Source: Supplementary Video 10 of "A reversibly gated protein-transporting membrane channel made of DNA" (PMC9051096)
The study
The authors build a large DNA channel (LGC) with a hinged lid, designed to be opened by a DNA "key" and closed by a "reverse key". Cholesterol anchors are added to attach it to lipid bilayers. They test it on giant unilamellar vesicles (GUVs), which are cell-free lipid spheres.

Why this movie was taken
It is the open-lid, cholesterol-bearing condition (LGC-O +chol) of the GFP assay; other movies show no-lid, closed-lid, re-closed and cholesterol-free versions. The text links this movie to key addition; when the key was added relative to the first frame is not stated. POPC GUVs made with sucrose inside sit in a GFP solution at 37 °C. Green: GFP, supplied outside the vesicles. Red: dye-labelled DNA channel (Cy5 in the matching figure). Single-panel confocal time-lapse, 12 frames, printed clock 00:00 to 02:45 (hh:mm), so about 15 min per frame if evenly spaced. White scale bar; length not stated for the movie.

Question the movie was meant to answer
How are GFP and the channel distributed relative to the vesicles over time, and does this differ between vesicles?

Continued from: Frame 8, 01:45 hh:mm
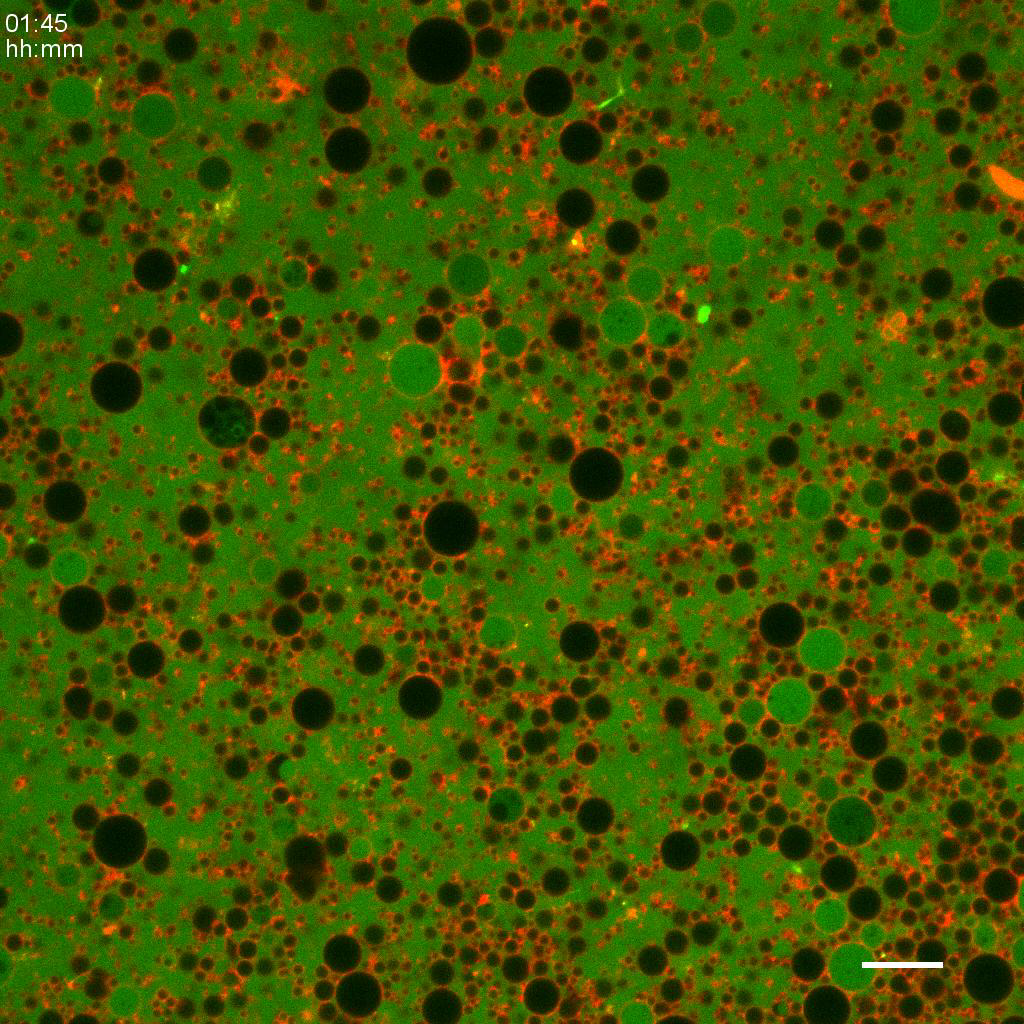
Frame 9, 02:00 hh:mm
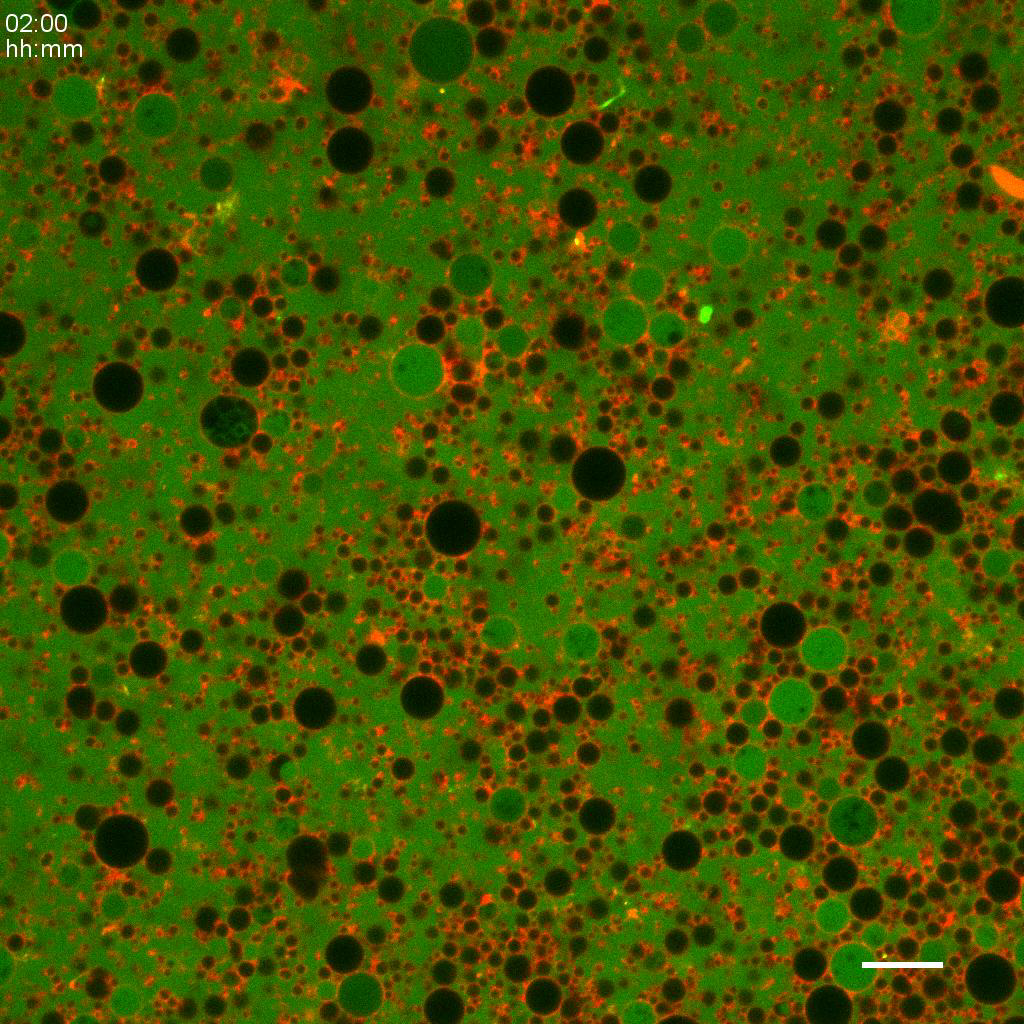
GFP has now breached the largest vesicle in view, at the top edge: its lumen was black at 01:45 and now holds an even, intermediate GFP level, while the membrane stays round at the same size. For so large a volume, partial filling within 15 minutes probably means several open pores or an early catch; a brief rupture is not yet excluded. A large vesicle at the lower edge is in a similar state.

Smaller vesicles went from dark to near bath level in the same interval: one right of centre, one in the lower-right cluster, one in the upper middle and the mottled vesicle's neighbour. Equally large vesicles close by remain black, so entry is still membrane by membrane.

The partly filled lower-right vesicle has brightened again, consistent with persistent pores; dark spots inside it are probably sealed inner vesicles. The vesicle caught partway at 00:45 can no longer be told from the bath around it by brightness, so GFP has probably reached equilibrium there after a smooth, slowing rise.

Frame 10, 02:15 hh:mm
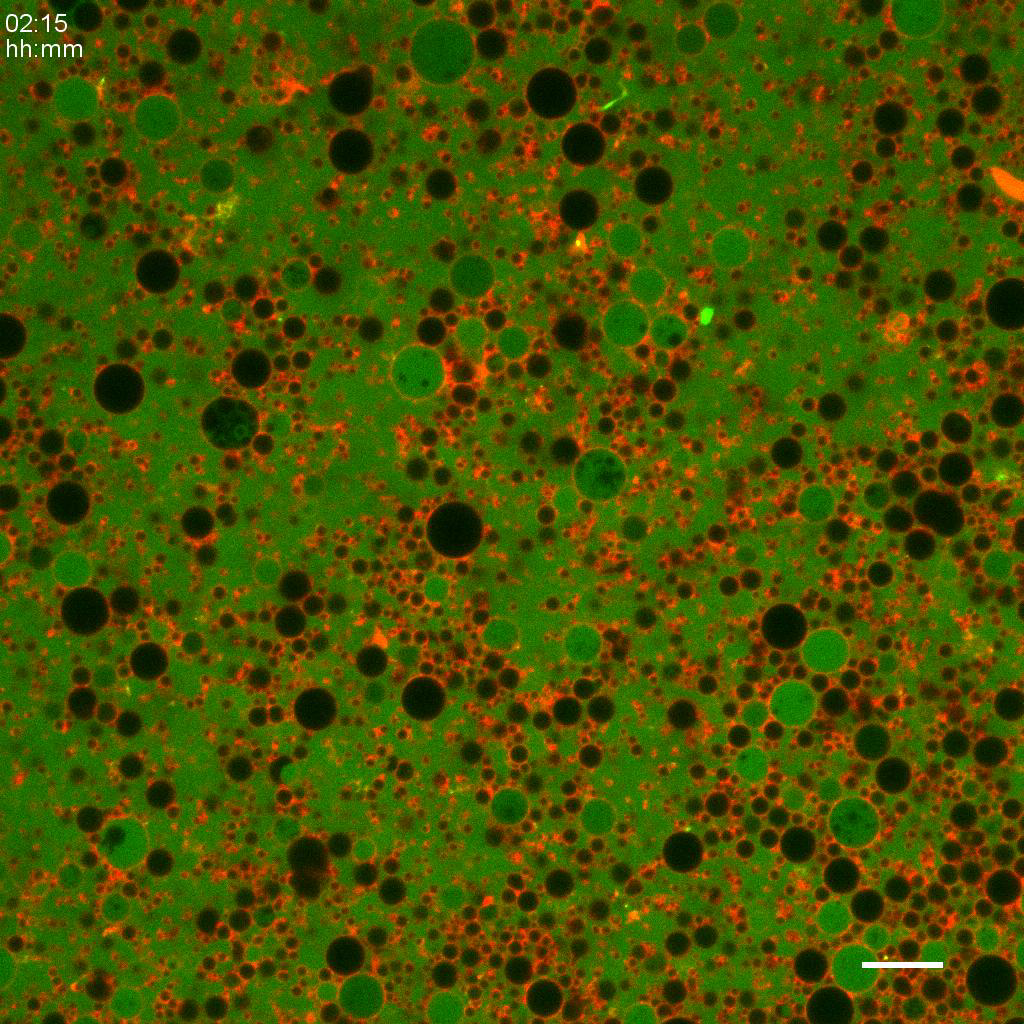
GFP has entered several more vesicles, and two large ones now expose compartments that are still sealed inside them. One near the lower left went from black to about bath level, and one right of centre filled most of the way; both kept about the same size. Each holds dark bodies that were invisible while the whole lumen was dark. These are probably enclosed vesicles whose membranes still exclude GFP. That would make sense if channels added outside mostly meet the outer bilayer, though an open pore need not let the much larger origami follow.

A mid-sized vesicle in the lower middle and one at the lower edge both went from dark to about bath level. A member of the lower-right cluster holds only faint GFP, so it was probably caught early or has few pores.

The lower-edge vesicle breached at 02:00 is brighter, and so is the largest one, at the top edge. Both breaches therefore persisted or recurred, since a single brief rupture would have left their levels unchanged. Many comparable vesicles remain black.

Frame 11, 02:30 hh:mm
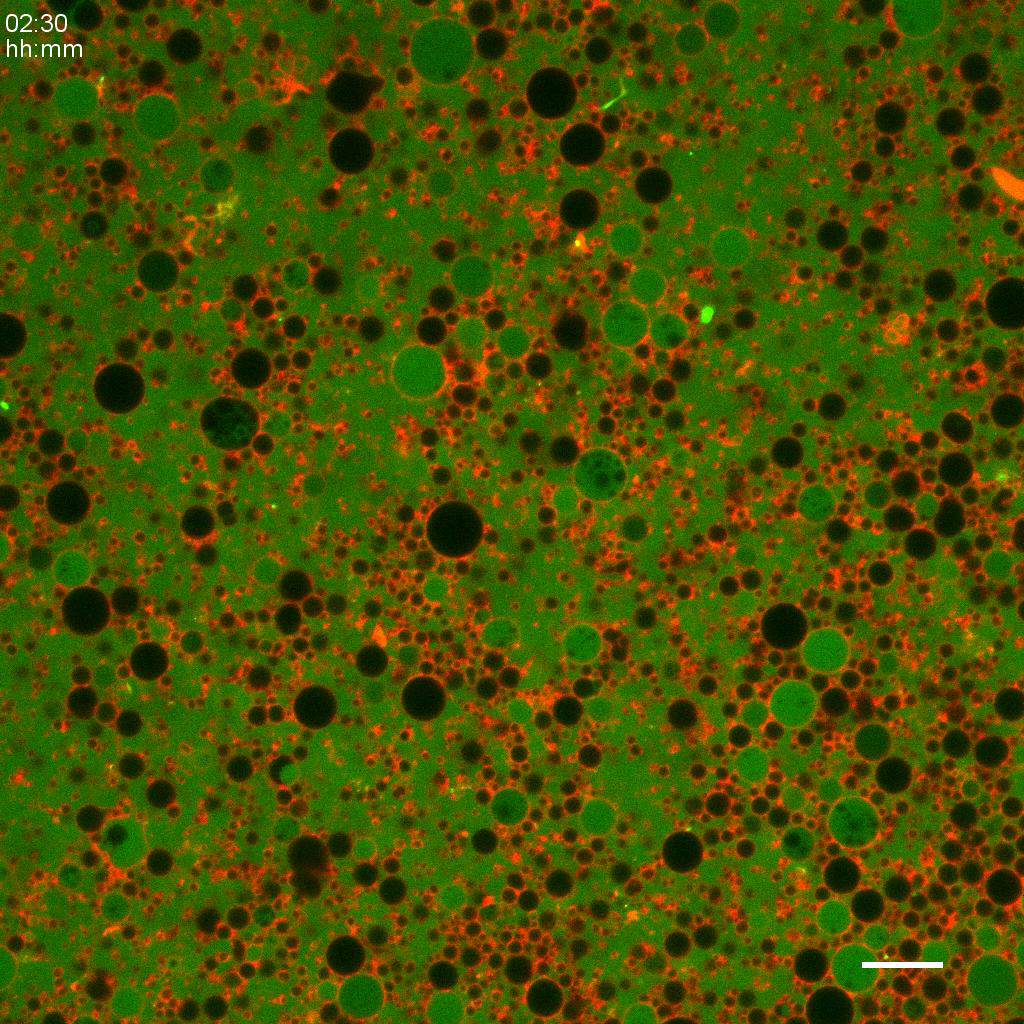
GFP entered another of the largest vesicles, the one in the lower-right corner, whose lumen went from black to near bath level in one interval while the membrane stayed round at about the same size. Such fast filling of so large a volume probably needs many open pores, though a brief rupture remains possible. Smaller vesicles near the upper left-centre and lower middle also filled, and one in the lower-right cluster filled partway around a dark, probably sealed, inner vesicle. A large vesicle at the left has only a faint, even GFP level, so its breach is recent or small.

The vesicle right of centre still holds distinct round dark bodies within its GFP-containing lumen, which strengthens the idea that their own membranes exclude GFP. The faintly filled cluster member has roughly doubled its GFP, so its leak is slow but open.

Membranes are also changing shape. The lower-left vesicle that filled at 02:15 has lost its round outline and looks smaller, so it may be losing volume, while a large vesicle near the upper left-centre is misshapen yet still black. At the right, one large dark vesicle no longer has its former outline, and a smaller GFP-filled one and a dark one sit there instead. It may have ruptured or been displaced, so this is not clear pore-mediated entry. Many large vesicles stay black.

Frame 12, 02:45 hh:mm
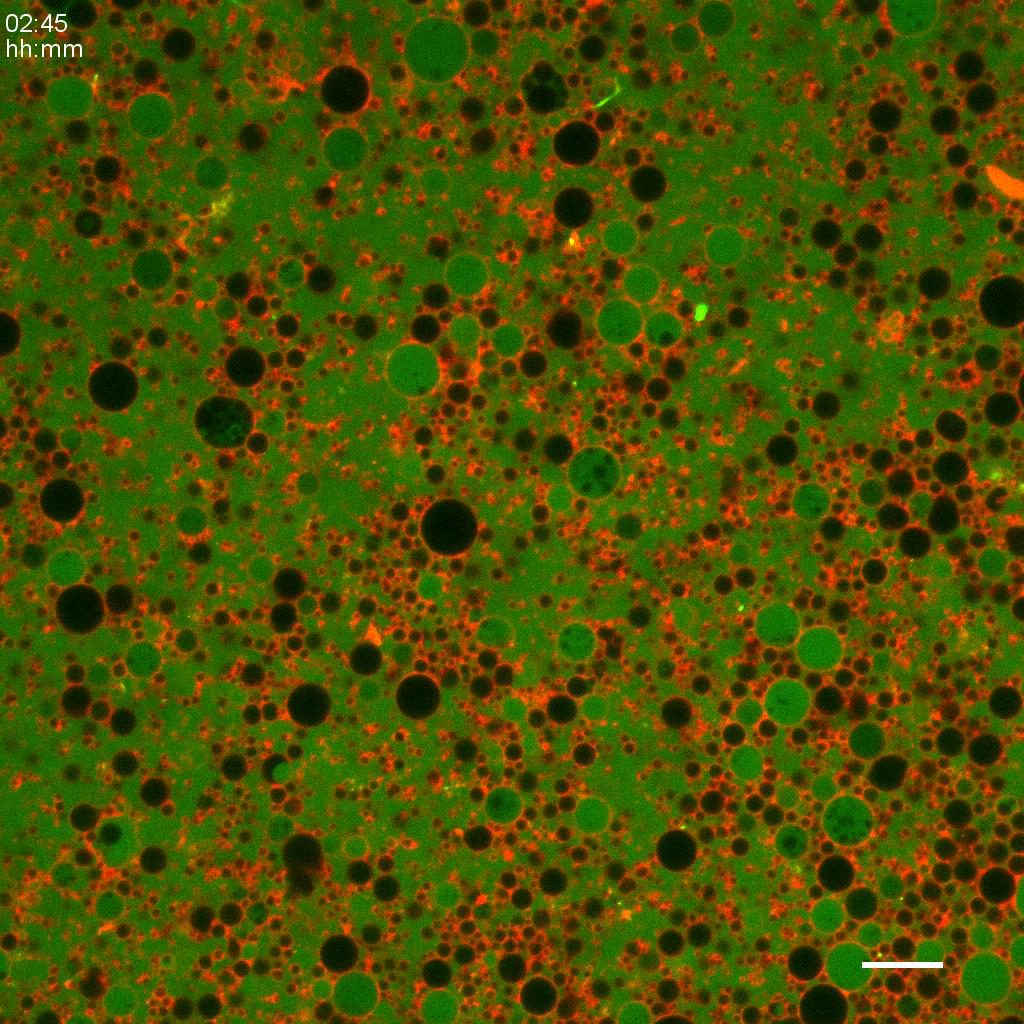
GFP is still breaching new membranes at the end of the movie, so the population has not reached a plateau. The large black vesicle touching a filled neighbour in the lower-right cluster rose to bath level or above within this interval, and a smaller one on the left also filled. Another at the left and one near the upper left-centre filled partway, and the left-hand vesicle that was faint at 02:30 has brightened further. These stayed round, and their different levels fit different start times or numbers of open pores.

A large vesicle near the top now shows GFP between dark bodies, probably inner vesicles still sealed, though it may have broken into a cluster. Beside the one that just filled partway at the upper left-centre, a misshapen vesicle has become round yet remains black, so changing shape need not make a membrane leak.

Many large, channel-outlined vesicles remain empty after 02:45, as expected if inserting an open channel is rare and random. In the study's closed-lid movie, channel builds up on the membranes in much the same way, yet almost every lumen that starts dark stays dark. That argues against damage from bound origami alone and for the open lid as the route.

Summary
The vesicles are sealed lipid spheres that GFP cannot cross unless the bilayer is breached. The cholesterol-anchored DNA channel is designed to supply that breach, and GFP would then diffuse in until inside matches outside. At 00:00 most lumens were GFP-free although many membranes already carried channel; a few vesicles held GFP before recording began. New entry was rare at first (none at 00:15, about one to three per interval to 00:45), then ran at a fairly steady five to ten of about 150 tracked vesicles per interval from 01:00 to 02:45, without a plateau. About half of the larger vesicles then contained GFP.

Roughly half of the lumens that filled passed 80% of bath level by the first frame after breach. Others filled gradually: the upper-left vesicle caught at 00:45 rose smoothly to bath level in about an hour, the large lower-right one rose from 01:30, and the largest, at the top edge, was partly filled at 02:00 and near bath level by 02:30. A few stopped partway, such as one at the top edge after 01:30, so some leaks close. Most stayed round and about the same size, which fits lasting pores better than bursting.

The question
This movie clearly answers the distribution question. Channel outlines many membranes, gathers at contacts and in clumps, and builds up throughout (compare 00:00 with 02:45). GFP starts outside most lumens and enters them one by one, at different times and rates (00:45, 01:30, 02:00, 02:45). Touching vesicles can differ completely, and densely coated ones can stay empty, so bound channel does not predict entry.

The cause needs the other movies. Over the same time, about half of comparable tracked lumens filled here and about 3 in 10 with the lidless channel, against almost none with the lid closed or re-closed and none without cholesterol. Closed-lid vesicles become coated too, so an open lumen explains entry better than coating or general membrane damage. Each condition is one field, and the time of key addition remains unknown. In another DNA-pore study, slow filling over several frames was read as a leaky bilayer (PMC6906287), so individual slow fillers are less certain.

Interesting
1. Inner vesicles stay GFP-free inside filled hosts (right of centre at 02:45, lower right from 02:00). Channels may breach only the outer bilayer, or too few may pass inside. I am fairly confident that sealed compartments exist, less so about why. Z-stacks and channel dye on the inner membranes would test this.

2. Coating comes well before entry, and filling rate varies widely. For another DNA channel, adsorption was immediate, perforation followed after a lag, and influx rate rose with vesicle area (PMC5036142). Here more of the larger tracked vesicles filled (about 60%, against 40% of the smallest), which fits more channels on a larger membrane, though blurred small lumens are harder to score. Fit filling curves against volume at faster sampling, vary channel dose, and bleach filled lumens: recovery would show that pores are still open.

3. Small vesicles and channel-rich particles become denser over time. The channel signal also rises in the closed-lid movie but not without cholesterol, so channel collecting on lipid is a likely part of it and does not need an open pore. Settling of sucrose-loaded vesicles, fragmentation and focus may contribute. Z-stacks and a lipid dye would separate these.

